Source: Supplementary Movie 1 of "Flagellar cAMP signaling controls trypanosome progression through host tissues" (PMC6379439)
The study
The authors delete the flagellar phosphodiesterase PDEB1, an enzyme of the cAMP pathway, in the single-celled parasite Trypanosoma brucei. They examine growth, movement in culture and infection of tsetse flies.

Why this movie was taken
It is the wild-type reference in a set of three high-speed movies; the other two show PDEB1 knockout cells and trypanin knockout cells (a known motility mutant used as a control). The cells are Lister 427 early procyclic (insect-stage) forms in liquid between two coverslips. Imaging is phase contrast, 10x objective with x2 magnification, with no fluorescent marker. It was recorded at 496 frames per second and played back at 30, so motion is slowed about 16-fold. The file joins four separate clips of wild-type cells, so cells and positions change abruptly between clips; a label such as "WT7.avi" is a clip name. Many frames in the file are repeats. No scale bar or clock is seen in the frames checked.

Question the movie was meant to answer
How do the flagellum and cell body of a wild-type cell move, and where do bends start and which way do they travel?

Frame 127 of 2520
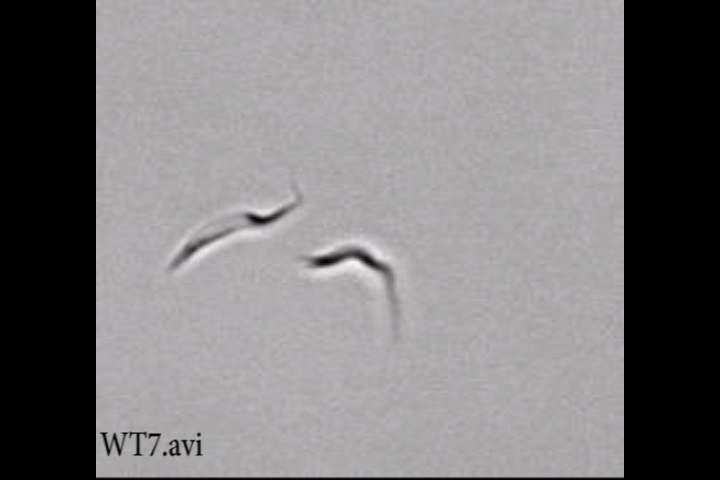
Each of these two cells is a procyclic *Trypanosoma brucei*, a tapered parasite driven by one flagellum. From other work, the flagellum emerges from a pocket near the posterior end and runs forward attached along the body, with its tip free beyond the anterior end. Dyneins slide the axoneme's microtubule doublets to make bends, and the paraflagellar rod runs alongside. Because the attachment zone ties the flagellum to a stiff but elastic microtubule corset, its bends also deform the body. Forward swimming normally uses waves travelling from tip to base, pulling the cell flagellum-first; base-to-tip beats are used to reorient.

PDEB1 normally breaks down cAMP in the flagellum. These wild-type cells set the reference for asking whether losing it changes where bends start, which way they travel, or how cells progress.

Both cells appear caught mid-beat, since they hold curves in more than one direction. One cell's slender end hooks sharply, probably the free flagellar tip, while its broader part arcs gently around a paler interior. The other's body arches, then turns steeply into a thin, faint extension, probably its anterior flagellum, perhaps partly out of focus. One frame cannot show wave direction or swimming.

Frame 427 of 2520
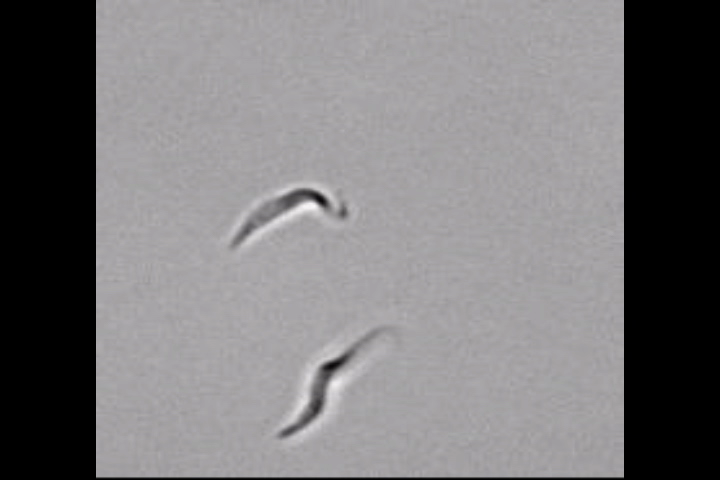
The two wild-type cells now beat in opposite directions: the upper one swims flagellum-first with tip-to-base waves, while its neighbour beats in reverse and turns. In the upper cell, bend after bend forms near the free tip and runs back toward the body as the cell advances about 0.4 of its length, which identifies the slender end as anterior. It alternates between a slim and a broad outline, probably by rolling. Late on its flagellum almost pauses and progress stops.

The neighbour first holds its body in a fixed arch while small ripples, roughly 12 per second, pass outward along the free flagellum from body to tip. The arched mid-body bend then tightens and itself travels forward to the tip. The posterior swings round and the long axis turns by about 80 degrees, while the flagellar tip stays almost in place as a pivot. In other work, procyclic cells tumble in this way: the proximal flagellum locks the body in a curve while the distal part beats base-to-tip (PMC6737910). A reversed beat on a bent body is not a mirror image of swimming, so it probably reorients the cell instead of backing it along its path.

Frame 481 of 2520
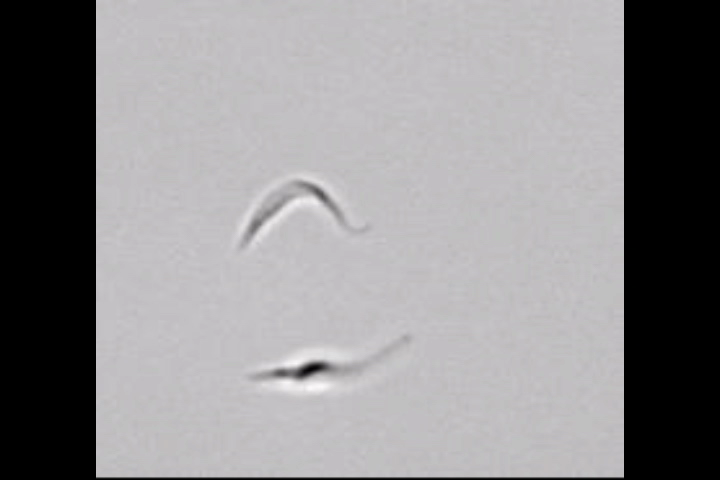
The lower cell has switched back to a tip-to-base beat: a bend forms at its anterior tip and passes toward the base. Its slender end curls over and deepens into a tight hook, the tip begins to bend the opposite way, and the original curve then lies near mid-body and flattens as the anterior end extends. Dynein activity probably switches between opposite sides of the axoneme behind each travelling bend.

The cell pays for the large bend in rotation. Its rear half swings about 40 degrees one way while the hook tightens, then about 80 degrees back as it opens. With viscosity dominating, torque balance would make the body counter-rotate. A tip-started beat can therefore swing a cell too, so turning does not need a reversed beat.

The upper cell meanwhile reverses briefly. The bend at the front of its body moves outward and ends as a curl at the flagellar tip, over less than 0.1 s; new bends then start at the tip again and the arch behind begins to move toward the posterior. Its posterior stays in place throughout, so this short reversal costs progress without producing a turn.

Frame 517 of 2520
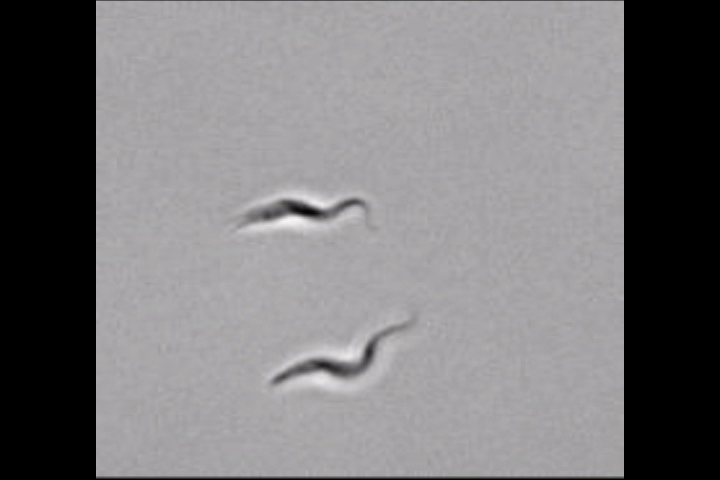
Both wild-type cells now beat from tip to base, the upper one having ended its brief reversal. Its anterior flagellum hooks one way, that curve moves back as the tip bends oppositely, and then a second hook forms and travels back to the front of the body. New bends thus start at the tip before older ones have gone, as expected if dynein activity alternates across the axoneme. The first curve fades where the body thickens, probably because the attached flagellum must bend the stiffer corset there. Meanwhile the body's broad arch flattens.

The lower cell repeats its larger beat: a nearly straight anterior end curls into a deep hook, the tip reverses, and the hook shifts toward mid-body while opening. Its body also comes more clearly into view, perhaps by rolling.

Neither cell advances much, so tip-to-base beating alone does not guarantee progress over a beat or two. No base-started wave is evident.

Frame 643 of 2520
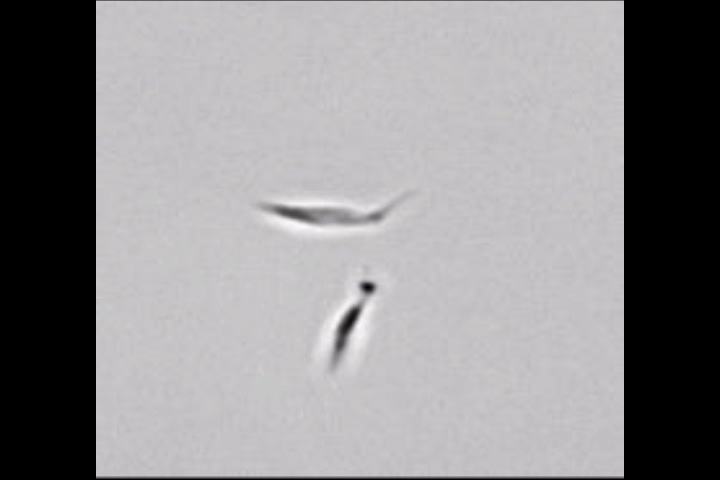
The lower wild-type cell turns while beating from tip to base. About four large hooks in a row form on the same side of its anterior flagellum, roughly 25 per second, and each moves back toward mid-body as the tip reverses. Meanwhile the mid-body keeps a steady opposite curve and the cell swings to a steeper heading by roughly 40–50 degrees. A one-sided, tip-started beat probably steers it, since drag on repeated hooks to one side would keep rotating the body. The body then straightens, and finally looks shortened with a compact dark spot in front. The flagellum is probably tilted along the line of sight or tightly curled there, so light crosses more of it. Rolling of the body with its attached flagellum could carry bends through depth like this.

The upper cell keeps its overall heading and edges forward by only about a tenth of its length, although its hooks also run from tip to base and alternate sides. Its posterior shifts sideways as much as forward, so much of the beat goes into rocking the body.

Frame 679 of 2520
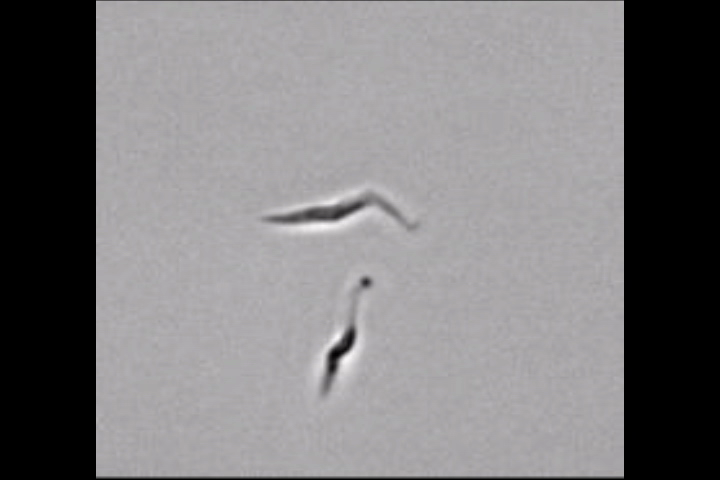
Both wild-type cells keep beating from tip to base, and the lower one probably does so across the plane of view. The upper cell supplies a clean sequence: its anterior tip hooks, the crest of that bend slides back toward the body as the tip reverses, and a fresh hook forms before the older curve has faded. By the end another crest lies near the front of the body, which has lost its broad arch. Its posterior end hardly shifts, so these waves reshape the cell more than they propel it.

In the lower cell, the dark spot strengthens the earlier reading of a flagellum seen partly end-on. The spot sits at the anterior end, then a similar dark point lies closer to the body while the flagellum extends thinly beyond it, and a spot reappears at the end. This fits a bend leaving the tip and a new one forming, though I infer the depth. The cell looks longer as its posterior moves away, probably by levelling or uncurling rather than swimming backward.

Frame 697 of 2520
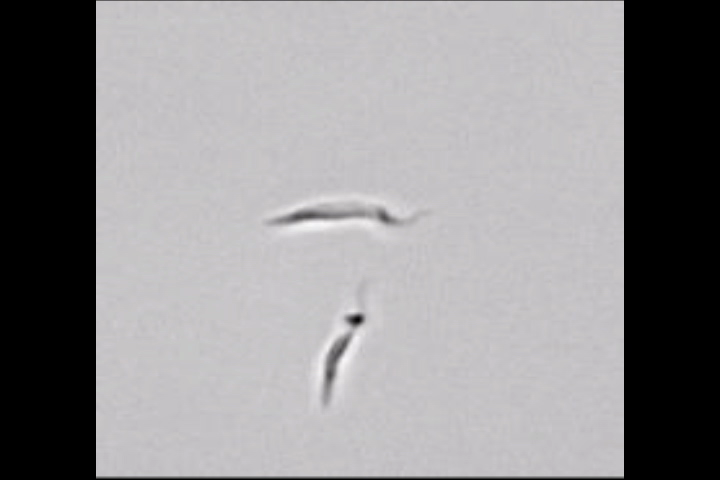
Each wild-type cell sends a bend from its anterior tip back to the front of its body, and the upper cell now shows the out-of-plane beating so far inferred only for its neighbour. A compact dark spot forms at the upper cell's tip, then lies next to the body while a thin flagellum reaches beyond it with opposite curvature. The lower cell's spot takes the same route, and its flagellum reappears faintly ahead. Because material ahead of the spot emerges as it moves, the spot is probably a passing bend, where the flagellum points partly along the line of sight, rather than a fixed structure. A tight in-plane curl remains possible.

The older bends fade as these arrive: the upper cell's sharp crest relaxes into a shallow arch, and the lower body's double kink opens into a gentle curve. The elastic corset probably helps straighten the body once dynein-driven bending passes. Neither posterior end advances appreciably, so this wave again mainly reshapes the cells.

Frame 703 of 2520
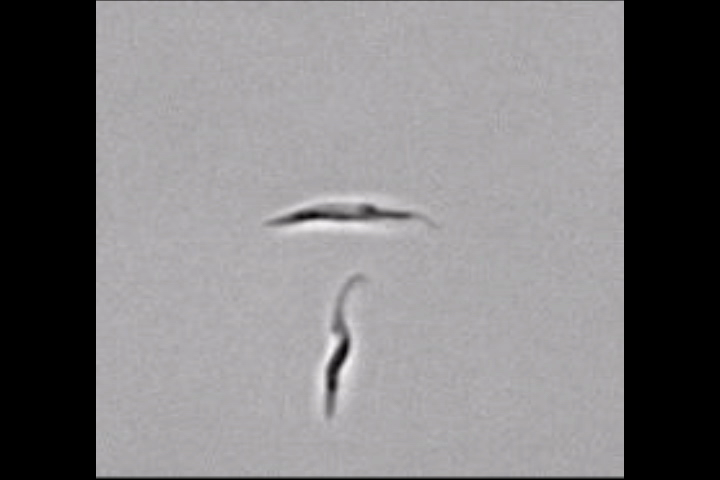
Both wild-type cells carry their last bend from the free flagellum into the body-attached part, continuing the tip-to-base wave. In the upper cell, the compact dark spot moves back from the front of the body onto its flank, while the flagellum ahead straightens and its tip bends the opposite way. The bend now only raises a small bump and the posterior stays still, probably because the stiffer corset resists bending along the attachment zone.

The lower cell's spot disappears; a sharp kink now lies in the front of its body, and the flagellum ahead comes into view as a hook. This strengthens the reading of the spot as a passing bend, probably turned partly into the plane by rolling. The posterior moves back by only about a twentieth of the cell's length, more likely a bend unfolding than backward swimming. The cells changed in one abrupt step, so the intermediate path is inferred.

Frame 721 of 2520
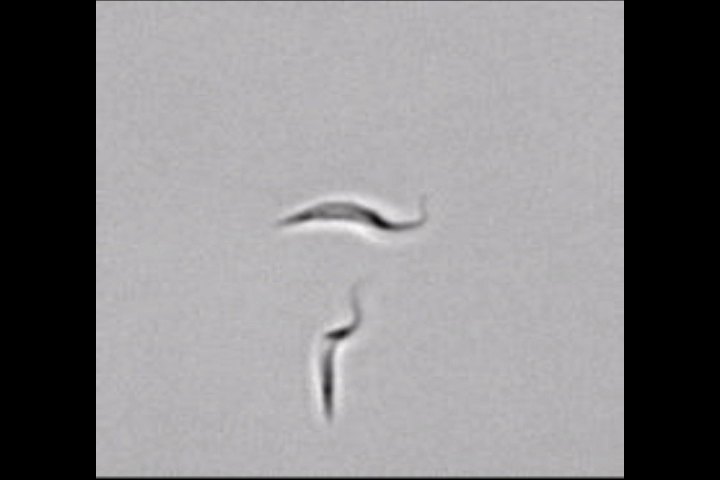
Both wild-type cells run another tip-to-base wave, and the lower one now shows what its dark spot is. Its anterior flagellum hooks over, and the crest of that hook darkens as the tip bends the opposite way. The dark part then moves back to the front of the body, where it becomes a short segment set almost at right angles, while the tip reaches forward again. This refines the earlier reading: the spot is probably the stretch between two opposite bends, tilted or densely overlapped in depth, rather than a single bend.

In the upper cell, a reverse bend starts at the tip, deepens and travels to the front of the body, and the body's arch flattens as it arrives. The attached flagellum is probably forcing the corset to follow.

The lower cell's posterior is drawn forward and then returns almost to its start, supporting bend folding and unfolding rather than swimming. Neither cell makes clear net progress, and no base-started wave is evident.

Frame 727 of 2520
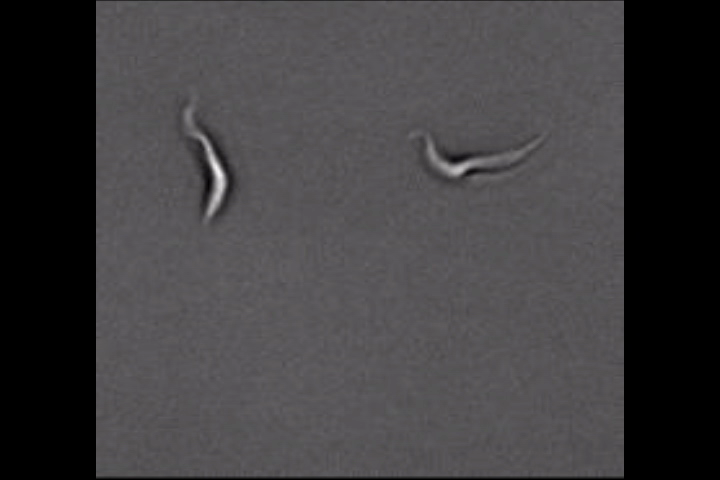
Two different wild-type cells now begin a new clip, so nothing here continues the beats or swimming of the earlier pair, and the change in position is not travel. Each again holds several bends of alternating direction at once, as expected if dynein activity switches sides along the axoneme while the attached flagellum passes its curvature to the body.

The left cell has a faint, slender extension with tight opposite curves, probably its anterior flagellum, and a broader bend in its thicker body. The right cell bends sharply at one end, which finishes in a small reverse curl; that end is probably anterior, while the rest tapers gently away. Its body shows two diverging edges, perhaps the flattened body or attached flagellum seen from the side, though defocus could contribute.

Contrast is reversed in this clip, so bright stretches cannot be equated with the earlier dark spots. No bend has yet been followed, leaving wave direction and the anterior assignments open in these cells.

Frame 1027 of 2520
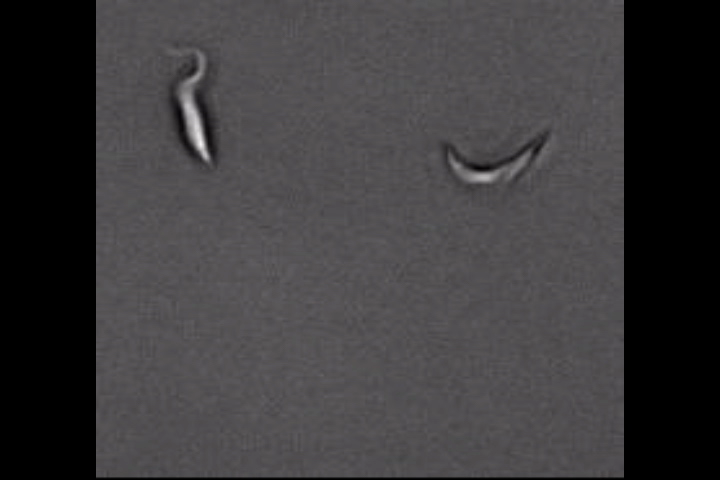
The left wild-type cell swims flagellum-first, advancing nearly half its length with its slender, hooked end leading, which supports my tentative anterior assignment for this cell. Every bend that can be followed starts near the tip and runs back to the front of the body, about 16–18 beats per second, within the 15–20 reported for tip-to-base swimming (PMC6737910). The bends die out where the body thickens, probably because the corset resists them. The body's own shallow bow changes side far more slowly, about once every two beats, so it is probably a curved body seen from alternate sides as it rolls. In other work, drag on the chiral cell shape rotates swimming procyclic cells (PMC5308837).

The right cell beats differently and slips slightly backward. Its body holds a nearly constant curve for long spells, and twice a bright, steep stretch of flagellum at the front of the body moves slowly outward toward the tip. That is a weak base-to-tip wave, much slower than its neighbour's beat. Finally the whole cell draws into a deep arch with a blunt anterior end, the flagellum probably curled or tilted through depth.

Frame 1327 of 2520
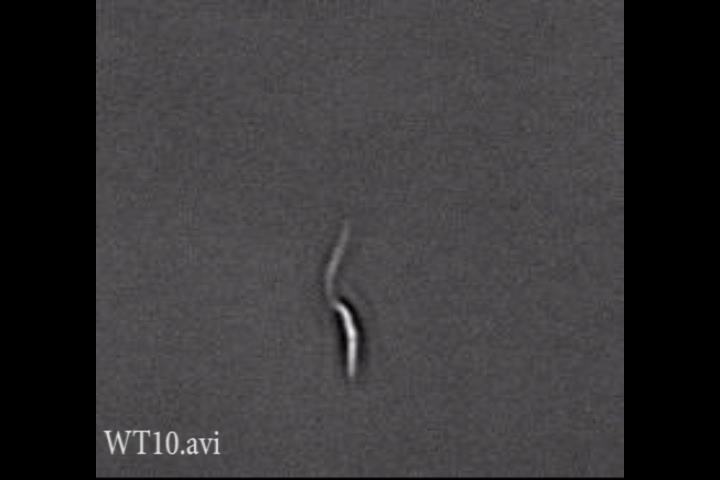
The left wild-type cell keeps swimming flagellum-first, its posterior advancing by about another third of a cell length. Its anterior flagellum hooks alternately to either side, each hook running from tip to base, while the body's shallow bow slowly changes side, probably with rolling.

The right cell sends a large bend the other way. Its deep arch sharpens into a V at mid-body, and that kink travels forward toward the anterior tip, as in a base-to-tip beat. As it passes, the body's curvature reverses and the rear half swings by roughly 60 degrees, although the line between the two ends barely changes. The posterior slips back by nearly a fifth of a cell length, as a reversed wave would push it. The body then settles into a nearly fixed S while only the free flagellum flicks, in a direction I cannot resolve. The slender flagellum's return confirms that the blunt end hid it by curling or tilt. In other work tumbling cells also lock the body in a curve and beat base-to-tip (PMC6737910).

A new clip then opens with a different, single cell. Its thin anterior flagellum curves opposite to its thicker body, so it also holds at least two bends, with wave direction not yet known.

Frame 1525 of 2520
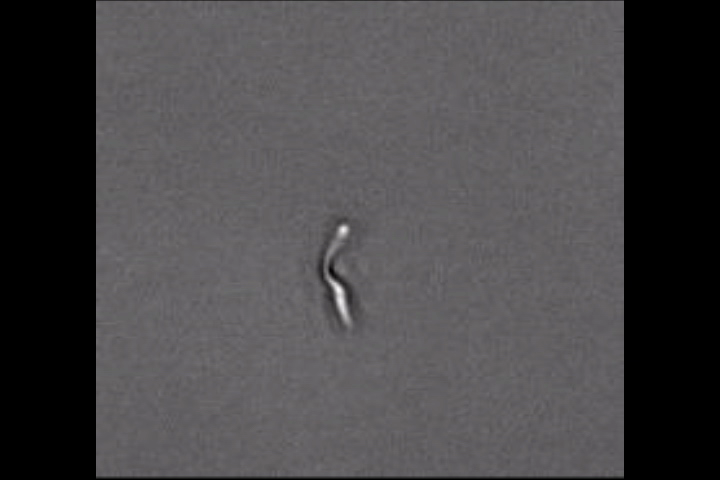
This single wild-type cell swims steadily flagellum-first on an almost constant heading, driven by repeated tip-to-base waves. Its posterior end moves forward by about a third of a cell length in all while the thin anterior flagellum leads, so this is real progress rather than a bend folding. Each bend forms near the tip, runs back to the front of the body and fades near mid-body as the next, opposite one forms ahead of it; at one point the cell holds a zigzag of several short bends. The body follows with shallower curves and a slight side-to-side swing of the posterior. The corset probably damps the bends while many small, nearly balanced beats keep the cell on course.

Late on, a compact bright spot forms at the anterior end, moves back along the flagellum as thin flagellum emerges ahead of it, and forms at the tip again. With this clip's contrast reversed, it matches the earlier dark spots: a bend passing through depth, perhaps as the cell rolls. The cell then looks about a third shorter, so its flagellum is probably tilted or curled out of plane.

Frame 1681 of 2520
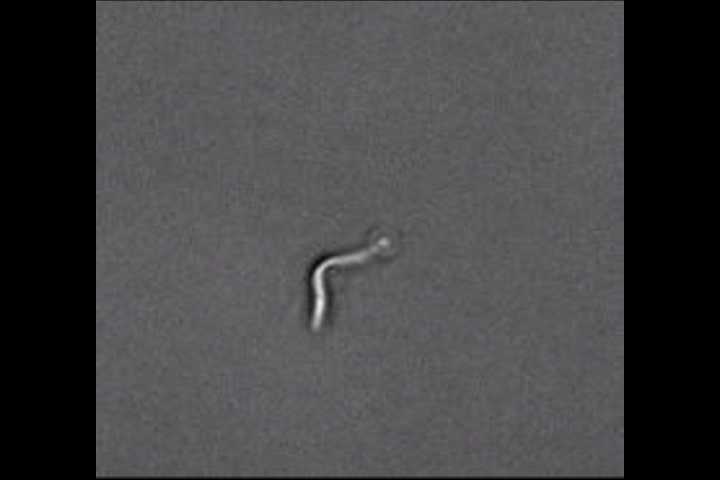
The single wild-type cell stops making forward progress and begins to turn, so its steady heading was only a phase. Its rear two-thirds lock into an S, and the anterior flagellum holds a hook that always faces the same side. Beyond that hook the distal flagellum keeps beating fast: it curls, bends back at the tip, and the reverse bend runs into the hook and disappears, once every 15–20 recorded frames. The beat is therefore still tip-to-base but hardly enters the body. In other work tumbling procyclic cells lock the body in a similar curve but reverse the distal beat (PMC6737910), so here the locked curve occurs without reversal.

Over several of these beats the hook itself creeps back from near the tip to mid-body and opens, until the front half points roughly 70 degrees from the rear half. The posterior hardly advances but shifts about a fifth of a cell length the other way, probably by viscous counter-rotation; dynein activity is probably biased to one side of the axoneme. The bright tip spot disappears and returns with a faint halo, supporting a flagellum passing through depth. The rear half has rotated only modestly, so the turn is incomplete.

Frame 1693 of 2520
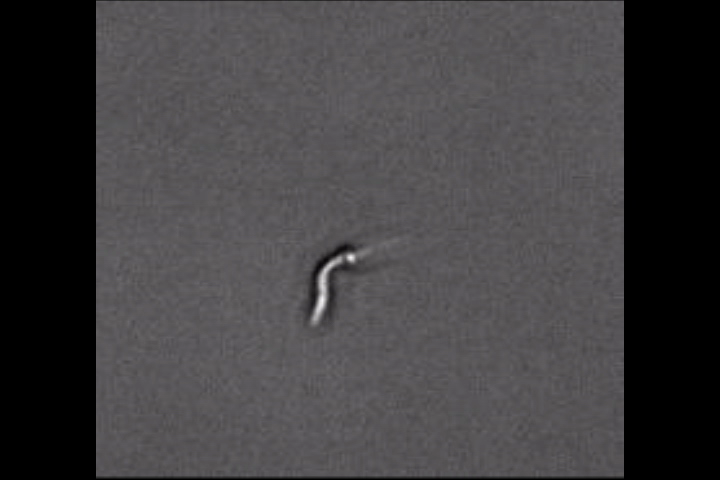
The single wild-type cell sends another tip-to-base wave through depth while its body continues to turn. The bright spot at the anterior end sharpens as its halo fades, then shifts more than halfway back toward the mid-body bend, and a thin, faint flagellum appears ahead of it. New length emerging in front means the spot was not the true tip; it is probably a steep out-of-plane stretch between bends, as in the first pair, although a tight curl is also possible. The emerging flagellum is faint probably because it is thin and partly out of focus.

Behind the wave, the mid-body bend softens and the rear half tilts roughly 10 degrees toward the front's heading. The elastic corset is probably recoiling, bringing the rear into line. The posterior edges forward only slightly. The turn thus goes on under a tip-started beat, with no reversal seen.

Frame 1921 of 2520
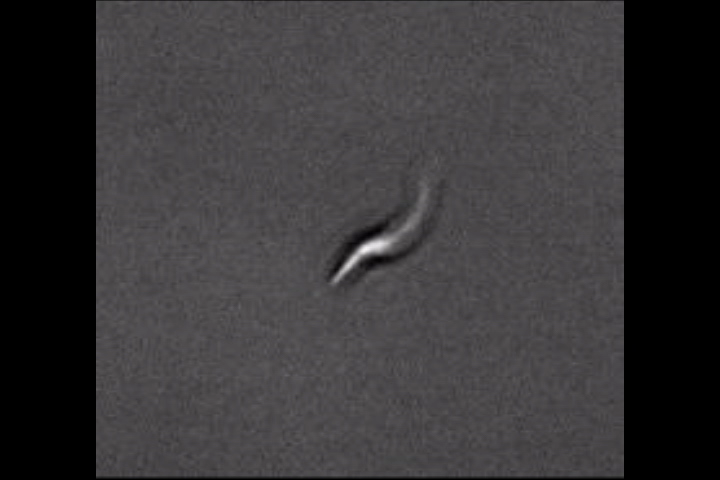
The wild-type cell completes its turn and resumes flagellum-first swimming. Its rear half swings roughly 35 degrees into line with the front as the mid-body bend opens. That moves the posterior sideways at first, probably through elastic recoil of the corset and viscous counter-rotation. The posterior then advances by about a third of a cell length along a nearly constant heading, so this is renewed progress.

The bright spot becomes a short, steep kink at the front of the body, then a gentle S. This strengthens its reading as a tilted stretch between opposite bends. As swimming resumes, beat after beat starts as a hook near the tip, passes to the front of the body while the tip curls oppositely, and now continues to near mid-body instead of stopping at a held hook. That deeper reach of the tip-to-base wave coincides with the return of thrust. The body broadens and narrows again, probably by rolling. The same wave direction thus accompanies both the end of the turn and the swimming.

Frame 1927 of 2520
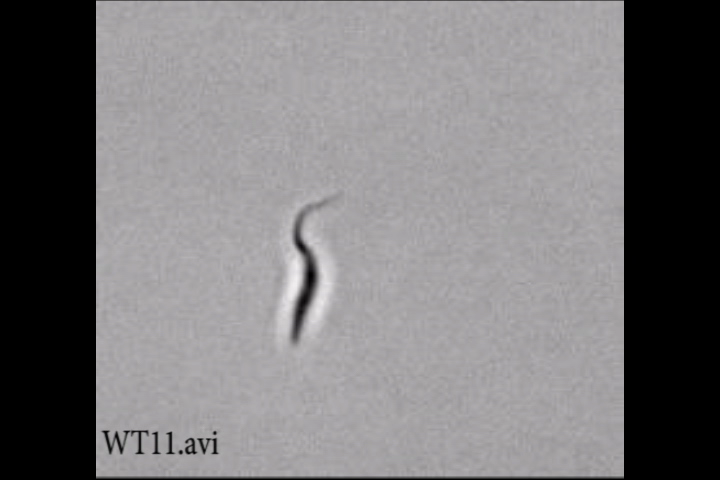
A different single wild-type cell opens the last clip, so its new position and heading do not continue the swimming just described. It lies almost wholly in the plane of view, from its thicker body to the thin flagellum extending beyond what is probably the anterior end.

The cell holds two main bends in opposite directions. The slender flagellum turns through roughly a right angle, while the body bows the other way by less than half as much and its rear tapers nearly straight. This fits dynein activity alternating between sides of the axoneme, with the attached flagellum bending a stiffer, thicker body less easily. It could also be one wave losing amplitude as it travels rearward, but a single posture cannot show that.

The cell has not visibly moved yet, so wave direction, and with it the anterior assignment, remains to be tested. Dark contrast returns here, so steep flagellar stretches should again look dark.

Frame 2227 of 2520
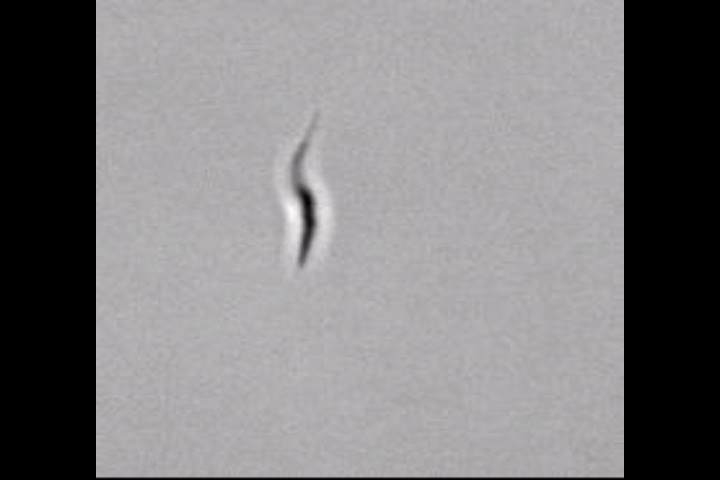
The single wild-type cell swims flagellum-first, which confirms the slender end as anterior. Its posterior moves forward by nearly half a cell length in all on an almost constant heading, so this is real progress. Probably the bends alternate evenly enough for sideways forces largely to cancel, leaving forward thrust.

Every beat here runs from tip to base. A crest forms near the tip, moves to the front of the body and flattens into a shallow bow near mid-body, while an opposite curve occupies the flagellum ahead. Each wave loses amplitude rearward: the free flagellum bends strongly, the mid-body less, and the posterior stays nearly straight, probably because the corset resists bending. No reversal interrupts the advance. The flagellum stays largely in view, with a dark spot at the tip only now and then, so this beat is flatter than those seen during turns, with occasional passages through depth.

